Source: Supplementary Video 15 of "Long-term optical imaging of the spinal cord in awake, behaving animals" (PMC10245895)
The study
The authors implant a chamber and clear window over the lumbar spinal cord of mice, correct the recordings for spinal cord motion, and image neurons, axons and microglia in the same animals over time.

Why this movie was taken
To view one area of the dorsal horn in repeated sessions, before and after noxious heat (in the methods, water at about 55 °C) to the right hindpaw. Spinal cord projection neurons express the calcium sensor GCaMP6s (Phox2a-Cre; Ai162 mouse), brighter when calcium rises; display is greyscale, one-photon widefield. There are 18 panels (6 columns, 3 rows), one per session, labelled day07 to day26 with some days missing. Days 7-8 are under isoflurane; the others are awake. A red bar at the left of the movie marks the stimulus. The window view includes both sides of the cord and, per the paper, the midline dorsal vein and dorsal ascending venules. Black borders have no usable data. The cord moves in awake mice, so residual motion is possible. Frame interval, scale and which side of each panel is right are not given.

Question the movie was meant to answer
How does projection neuron fluorescence behave around the heat stimulus, where, and how do sessions and states compare?

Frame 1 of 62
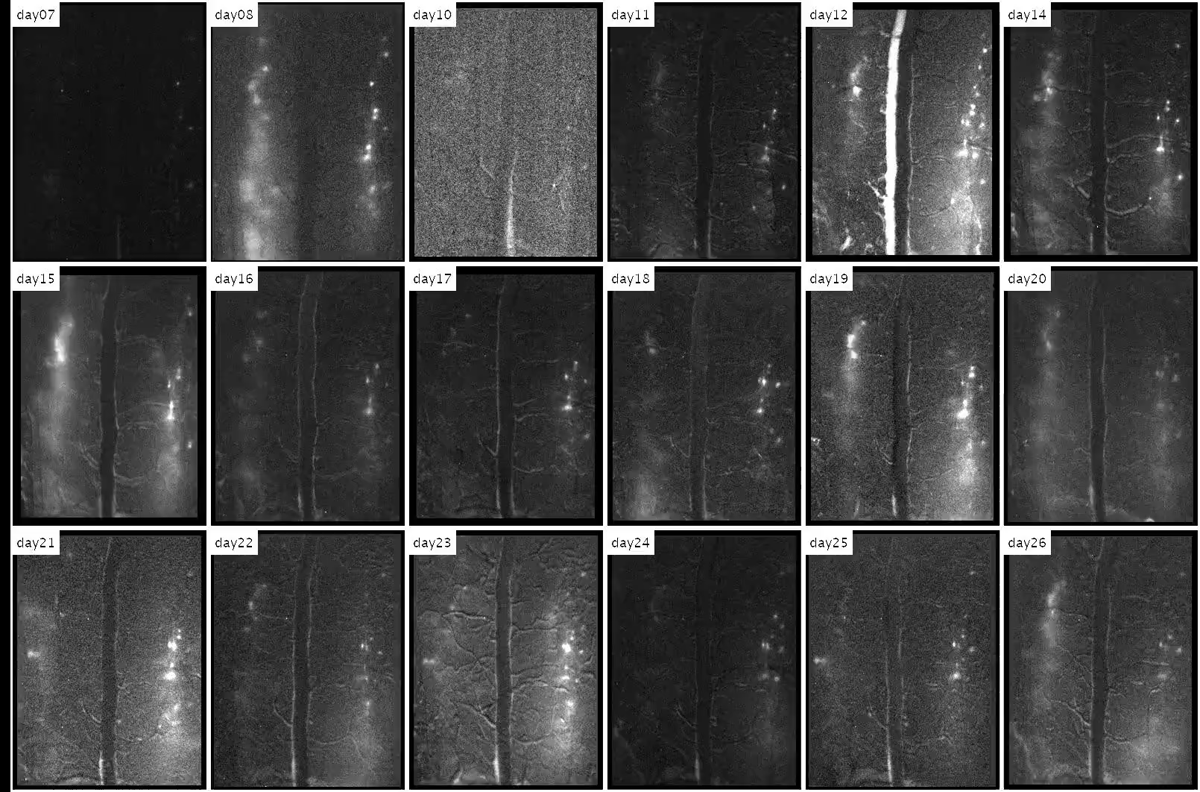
The cells filmed here are Phox2a-lineage projection neurons, which carry pain, itch and temperature signals from the dorsal horn to the brain. From other work, many lie in lamina I, others deeper, and most lamina I cells can be labelled from the lateral parabrachial area, chiefly across the midline (PMC8429737). Noxious heat opens channels such as TRPV1 on nociceptor endings in the paw. Those afferents enter the cord on the same side and excite projection neurons directly and through interneurons, so calcium entry during firing should brighten GCaMP6s, mainly on the stimulated side.

No stimulus bar is showing, so this is probably the pre-stimulus state. The labelled neurons already form two sparse columns flanking the midline vein: one of compact spots, probably superficial somata, and one mostly diffuse, probably blurred deeper cells and neuropil. Similar clusters recur across many awake sessions, suggesting the same cells are being revisited. Day 8, under isoflurane, also has signal in both columns, while day 7 is nearly dark.

One frame cannot separate resting GCaMP6s fluorescence from ongoing firing. The vein is dark because blood absorbs light and lacks the sensor, but on day 12 a saturated stripe of the same width lies right beside the dark one, and vessel edges glow, suggesting normalisation or motion effects; changes within a session will therefore be more informative than brightness between panels.

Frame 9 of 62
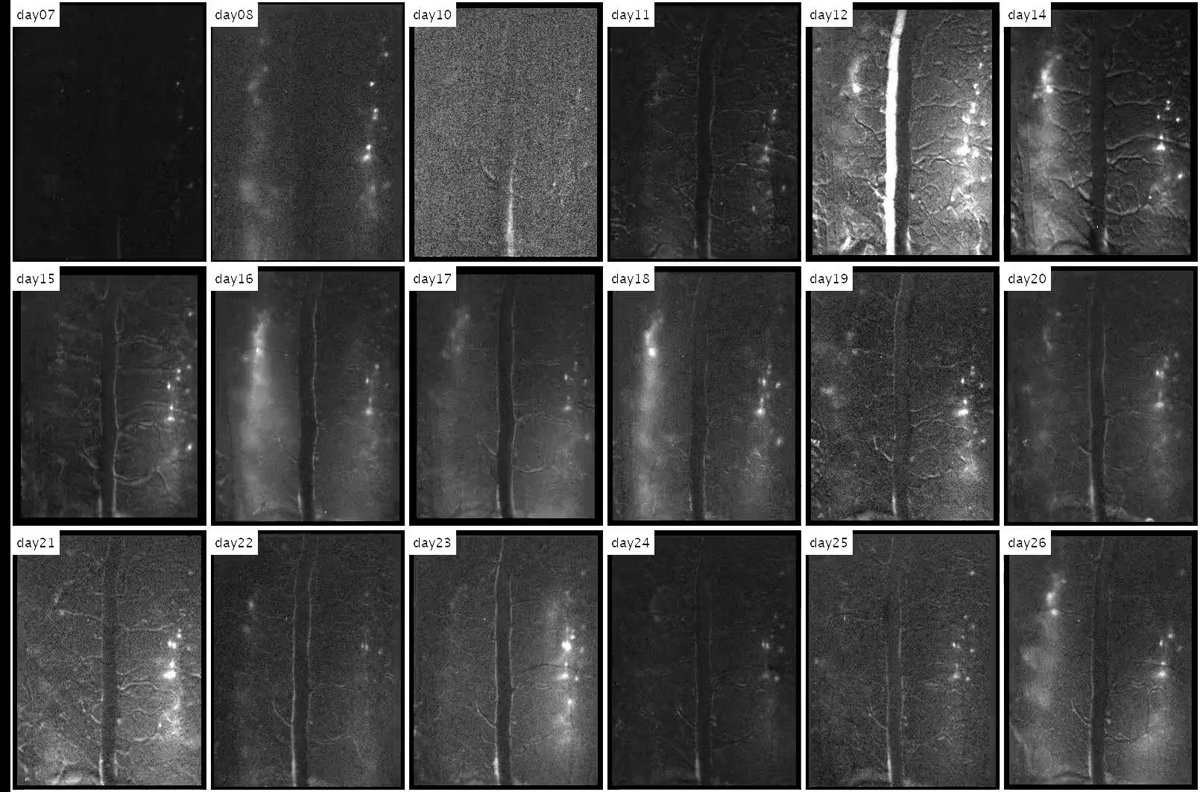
Projection neurons are switching between high and low calcium before any stimulus bar appears, so the heat is probably not the cause. The side with the diffuse column changes most, and the bouts are not aligned between sessions. On day 15 this side is bright at first and then fades quickly, on day 20 it flares and subsides, and on days 16 and 18 it rises late. The haze and the sharper cells within it rise together, suggesting shared drive to cells and neuropil, perhaps from movement, touch or descending input; behaviour is not shown. On day 19 a separate lateral spot brightens and then dims.

The compact cells across the midline change less in most sessions, but their side also takes part: on day 17 haze rises there first and the opposite column follows, and on day 26 both sides rise and fall together. Sharper vessel edges on days 12 and 14 point to movement or focus shifts, but one-sided flares are harder to explain that way. Under isoflurane on day 8, the diffuse side declines while the opposite spots persist, so calcium can also change under anaesthesia.

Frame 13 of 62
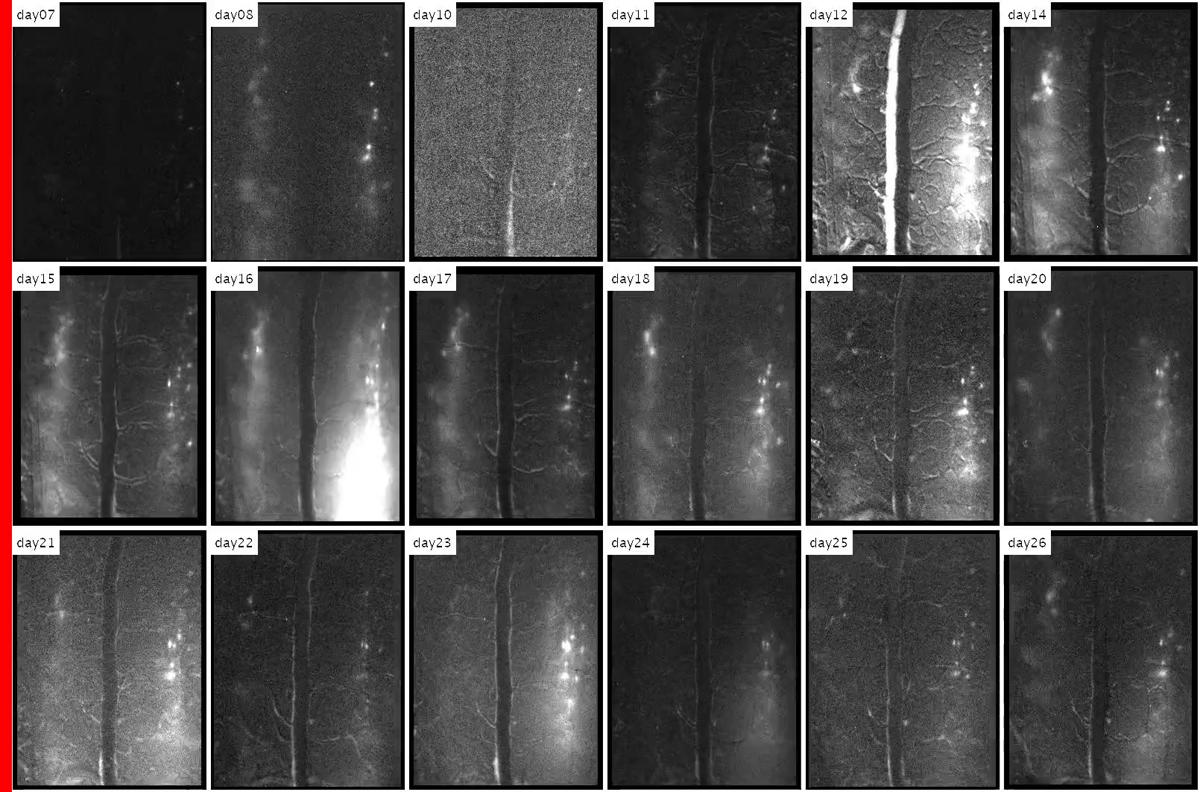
Noxious heat is probably now driving projection neurons on the compact-cell side, making this the likely stimulated side. The stimulus bar came on two frames ago, and on day 16 a faint haze there becomes a saturating GCaMP6s flare within about one frame, strongest toward one end of the imaged cord. Most other awake sessions show a first, weaker haze in the same region, including days 12, 14, 18, 19, 20, 23 and 24. This shared timing and location fits a paw map, where afferents from one skin area converge on one stretch of dorsal horn. Signal spreading beyond the compact somata probably combines dendrites, neuropil and deeper cells with scattered light, which may also explain the rise across the midline on day 16.

The diffuse column behaves differently in most sessions: it brightens on days 15 and 17 around bar onset and fades on days 18 and 26, so those bouts look independent of the heat. Day 21 is the exception, brightening on both sides at once. Days 10, 11 and 17, and both isoflurane sessions, show no clear response yet. Differences in paw contact time or brain state could explain that.

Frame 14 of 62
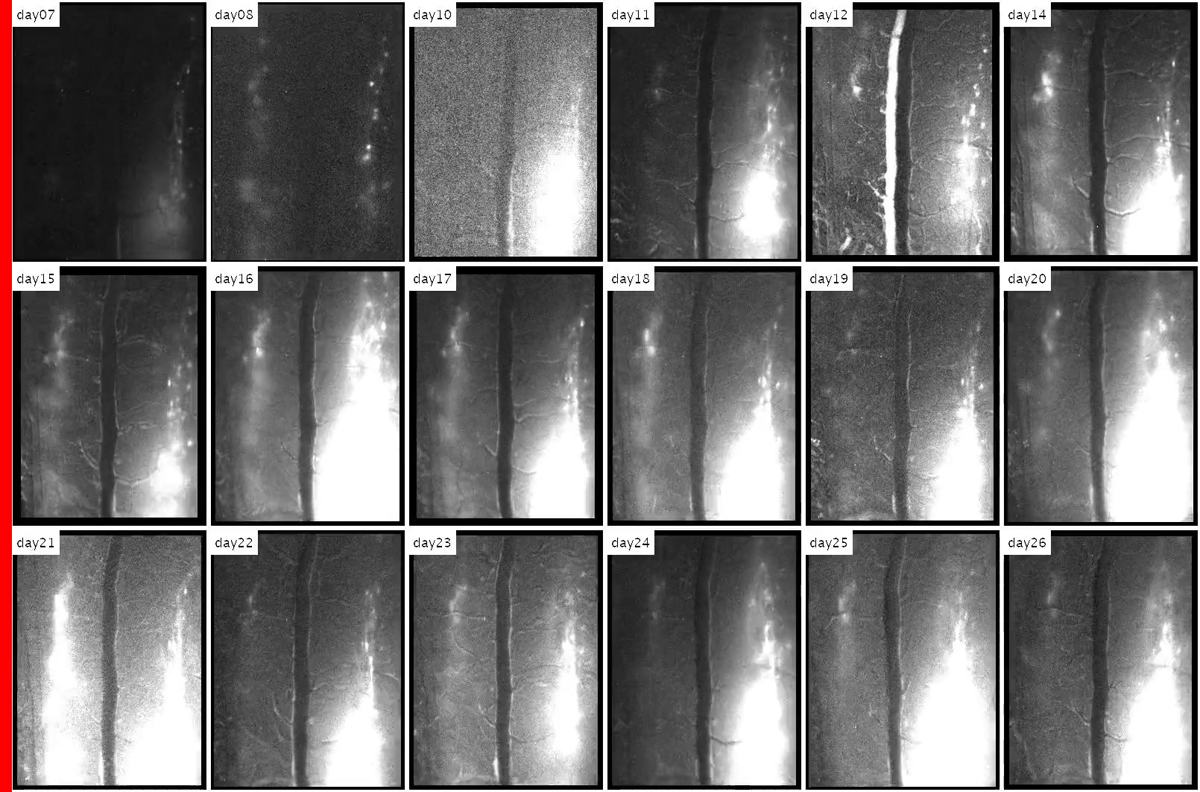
Noxious heat has now recruited the compact-side projection neurons in almost every session, which strongly supports this as the stimulated side. Within one frame, GCaMP6s saturates the same end of the cord, probably the paw's map territory, and tapers along the column. On day 16 the flare extends to cells farther along. Converging nociceptor input and local excitatory interneurons could spread firing this way, though scattered light widens the apparent area and saturation hides peak differences.

Isoflurane does not abolish the response: day 7 brightens at this end, and more cells appear along its column, while day 8 has not changed. Day 15 responds more weakly than most awake sessions. On day 12 the brightest mid-column cells have already dimmed while weak haze persists in the paw territory, so its response is poor or partly obscured by movement.

Across the midline, most sessions gain a smooth glow, much of it probably light scattered from the stimulated side. Day 21 instead flares strongly there, and on days 23 and 25 the elongated cluster itself stands out above the glow. Active cells, not only scatter, must therefore contribute, perhaps through commissural or arousal-related drive arriving with the heat.

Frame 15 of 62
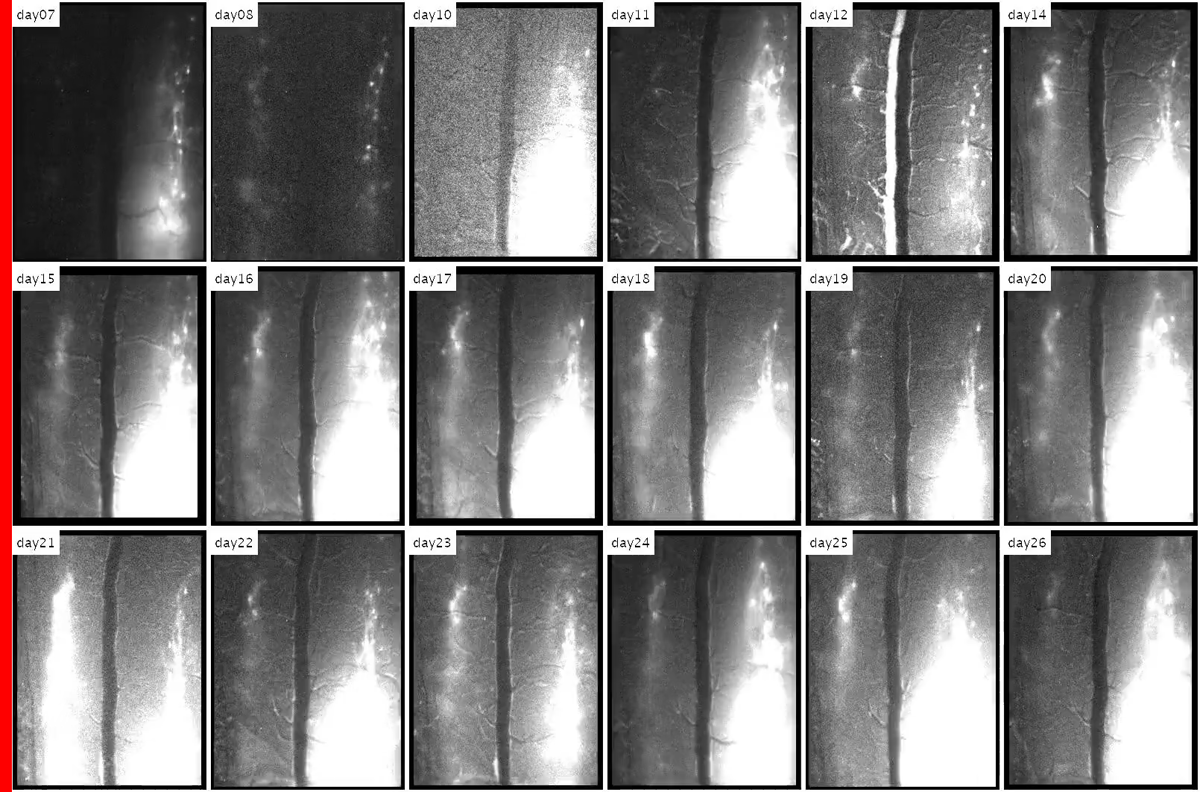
Heat-driven calcium is still building in the compact-side projection neurons, as expected if nociceptor input continues and GCaMP6s sums successive bursts of firing. The saturated territory enlarges from the same end of the cord on days 10, 11, 14, 18, 22, 24 and 25, while day 16, which started earliest, expands no further. Day 15 now floods this territory, so its weak response in my last note was really a later rise. These onset differences, mostly about a frame, may reflect paw contact time or alignment rather than differences in excitability.

Under isoflurane, day 7 brightens strongly in both haze and individual somata, including cells well along the column, so anaesthesia still permits broad recruitment. Day 8 stays unresponsive, perhaps from deeper anaesthesia or failed stimulation. Day 12 gains only slight paw-territory haze.

Across the midline, the elongated cluster now brightens in most later awake sessions (days 17 to 25), with day 21 remaining strongest. This shared timing, up to about two frames behind the stimulated side, makes coinciding spontaneous bouts unlikely; a commissural relay or an arousal or withdrawal signal is likelier. Days 10 and 11 gain only smooth haze there, as scattered light would give, and neither anaesthetised session recruits the cluster.

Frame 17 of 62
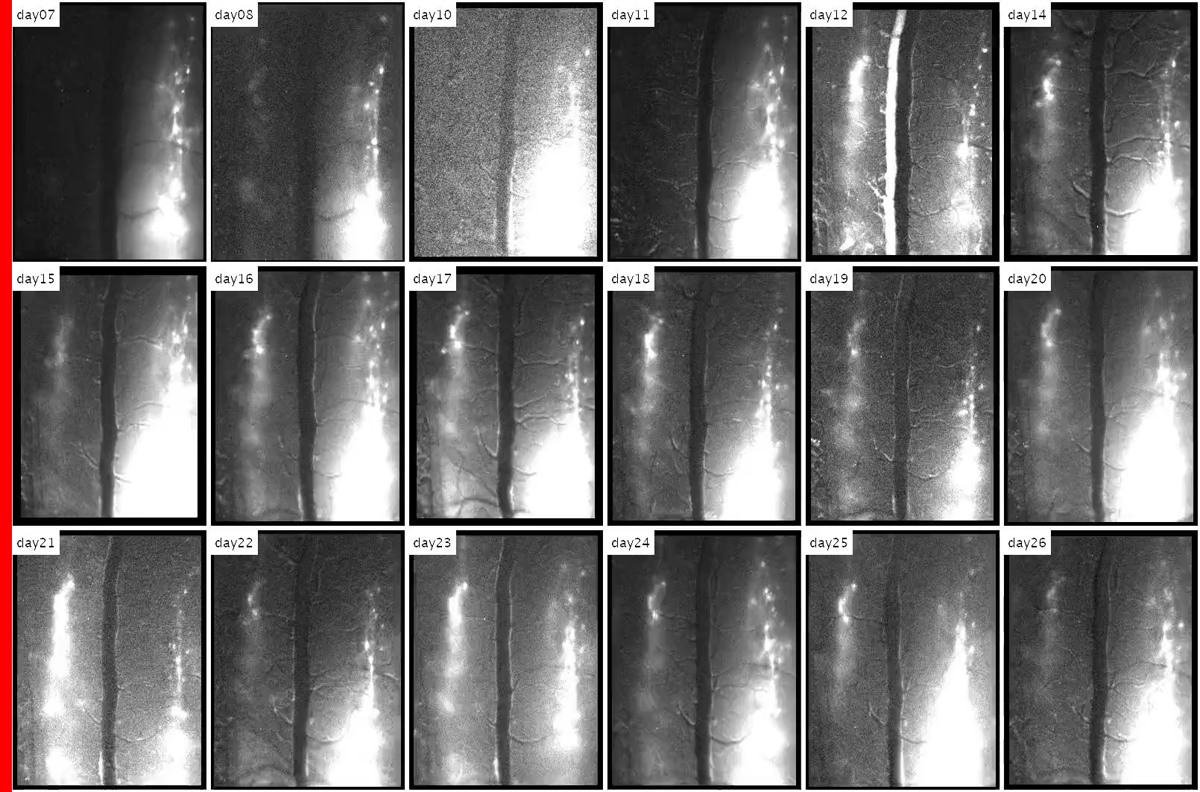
Heat-evoked calcium is now falling in the awake projection neurons although the stimulus bar remains on. The saturated territory retreats toward the end of the cord where it began, clearly on days 14, 16, 20, 22, 24 and 26. Separate somata re-emerge from the haze, suggesting that the outer spread came from weaker recruitment or scattered light around a more strongly driven core. Paw withdrawal, nociceptor adaptation or local inhibition could reduce the drive, and slow GCaMP6s decay would lag behind the drop in firing. Day 15, which rose late, is receding less. Day 12's weak paw haze peaked only in the last frame.

Day 8 now responds under isoflurane: haze and then several somata brighten progressively in the same territory, so my suggestion of deep anaesthesia or failed stimulation was premature. Day 7 stays bright too. Slower recruitment under anaesthesia, or later paw contact, could explain the lag.

Across the midline, the cluster has now joined on days 12 and 16 as well, giving 11 of 16 awake sessions with an opposite-side response under the bar. It often peaks a frame or more after the stimulated side, as on days 17, 20, 23 and 24, while day 21's broad haze already subsides. The cluster shows no such rise on days 10, 11, 14, 15 and 26, nor under isoflurane, so this component needs more than paw input alone.

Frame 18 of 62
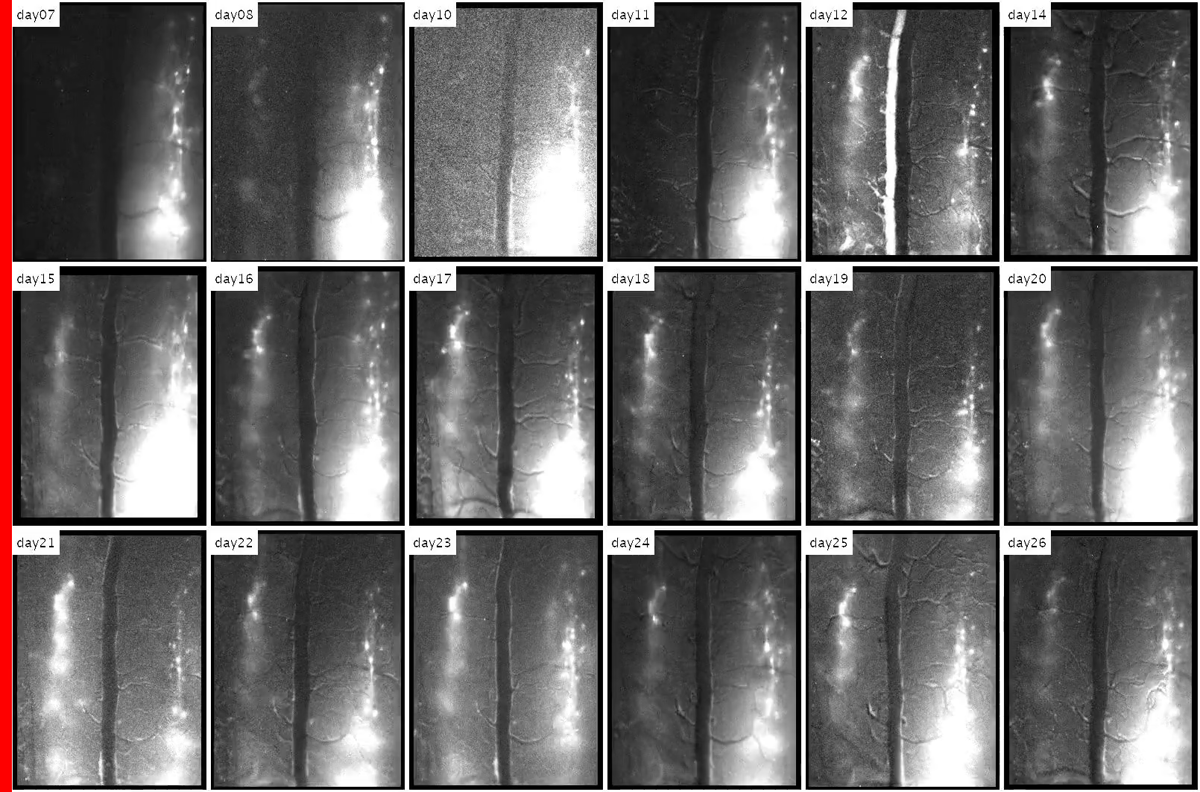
Awake projection neurons on the stimulated side keep losing heat-evoked calcium while the stimulus bar stays on. The bright territory shrinks further toward its core, most clearly on days 10, 14, 17, 18, 19 and 22, while separate somata farther along the cord stay visible. Firing has probably dropped below the rate needed to maintain the peak, with GCaMP6s decay and calcium clearance shaping the fall; the bar cannot show whether the paw is still in contact. Day 15, the late riser, remains broadly saturated.

Under isoflurane, day 8 goes the opposite way, with haze and somata still brightening, while day 7 has just passed its peak and begins to fall. Both anaesthetised responses peak later than the awake ones, perhaps because recruitment is slower or because the paw is not withdrawn.

Across the midline, the heat-linked activity is fading on days 12, 21 and 23, and more slowly on days 16, 17 and 24, as expected if its drive is also ending. Days 22 and 25 still brighten slightly, so the two sides do not decay in step. On days 12 and 25 vessel edges sharpen, so movement or refocusing may contribute to brightness changes there.

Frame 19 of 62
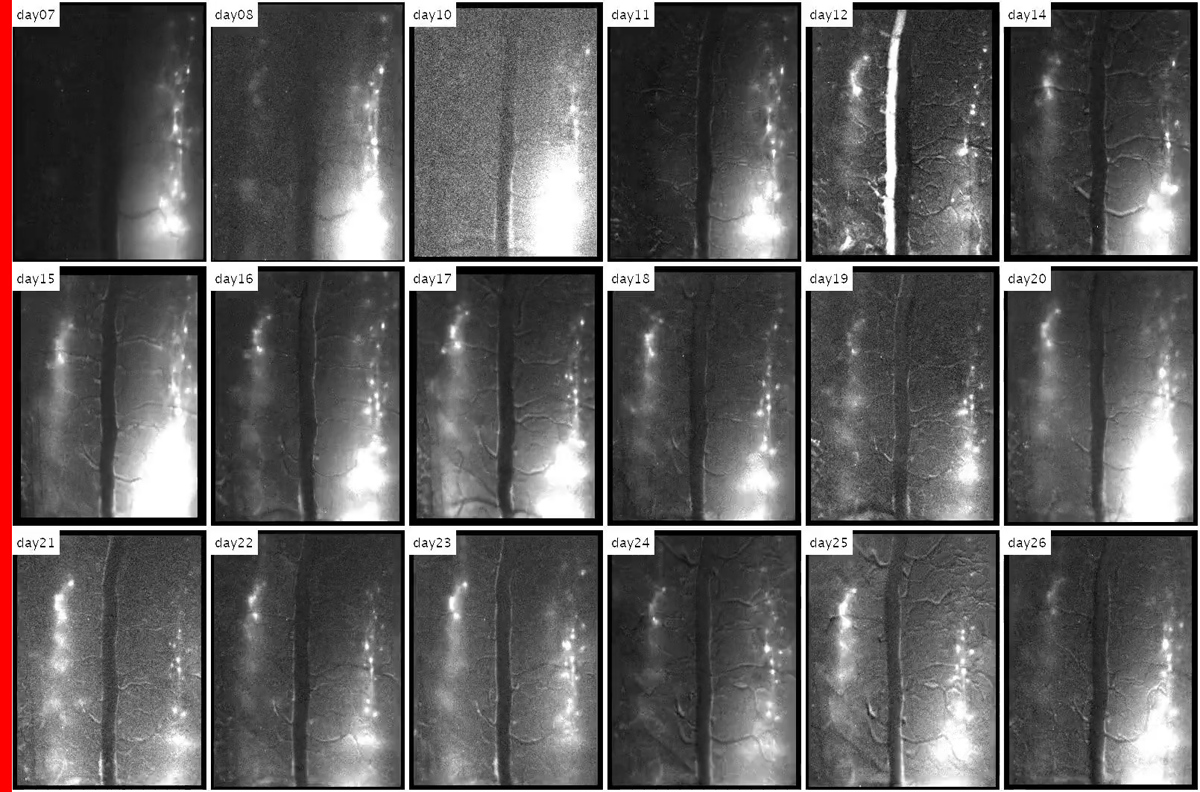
Heat-evoked calcium is now falling under isoflurane as well as in awake sessions, with the stimulus bar still on. On day 7 the haze thins until individual projection neurons stand out within the formerly bright core, and on day 8 it begins to contract. The anaesthetised responses therefore recover too, lagging the awake ones by a few frames.

In awake sessions, days 11, 18, 22 and 24 drop clearly. On days 11 and 18 the remaining signal forms a compact patch just inside the imaged end of the cord, so the response centre is not simply at the edge, as I had implied. This patch probably holds the most strongly driven cells and neuropil, whose calcium takes longest to clear. Day 15 has started to recede, while day 20 stays broad and shrinks only slowly, perhaps because its drive lasts longer.

Across the midline, the heat-linked signal keeps dimming in most sessions, including days 16 and 18. Day 15 differs: its elongated cluster only now brightens, after showing no rise during the peak, which may be a late version of the same response or a separate bout.

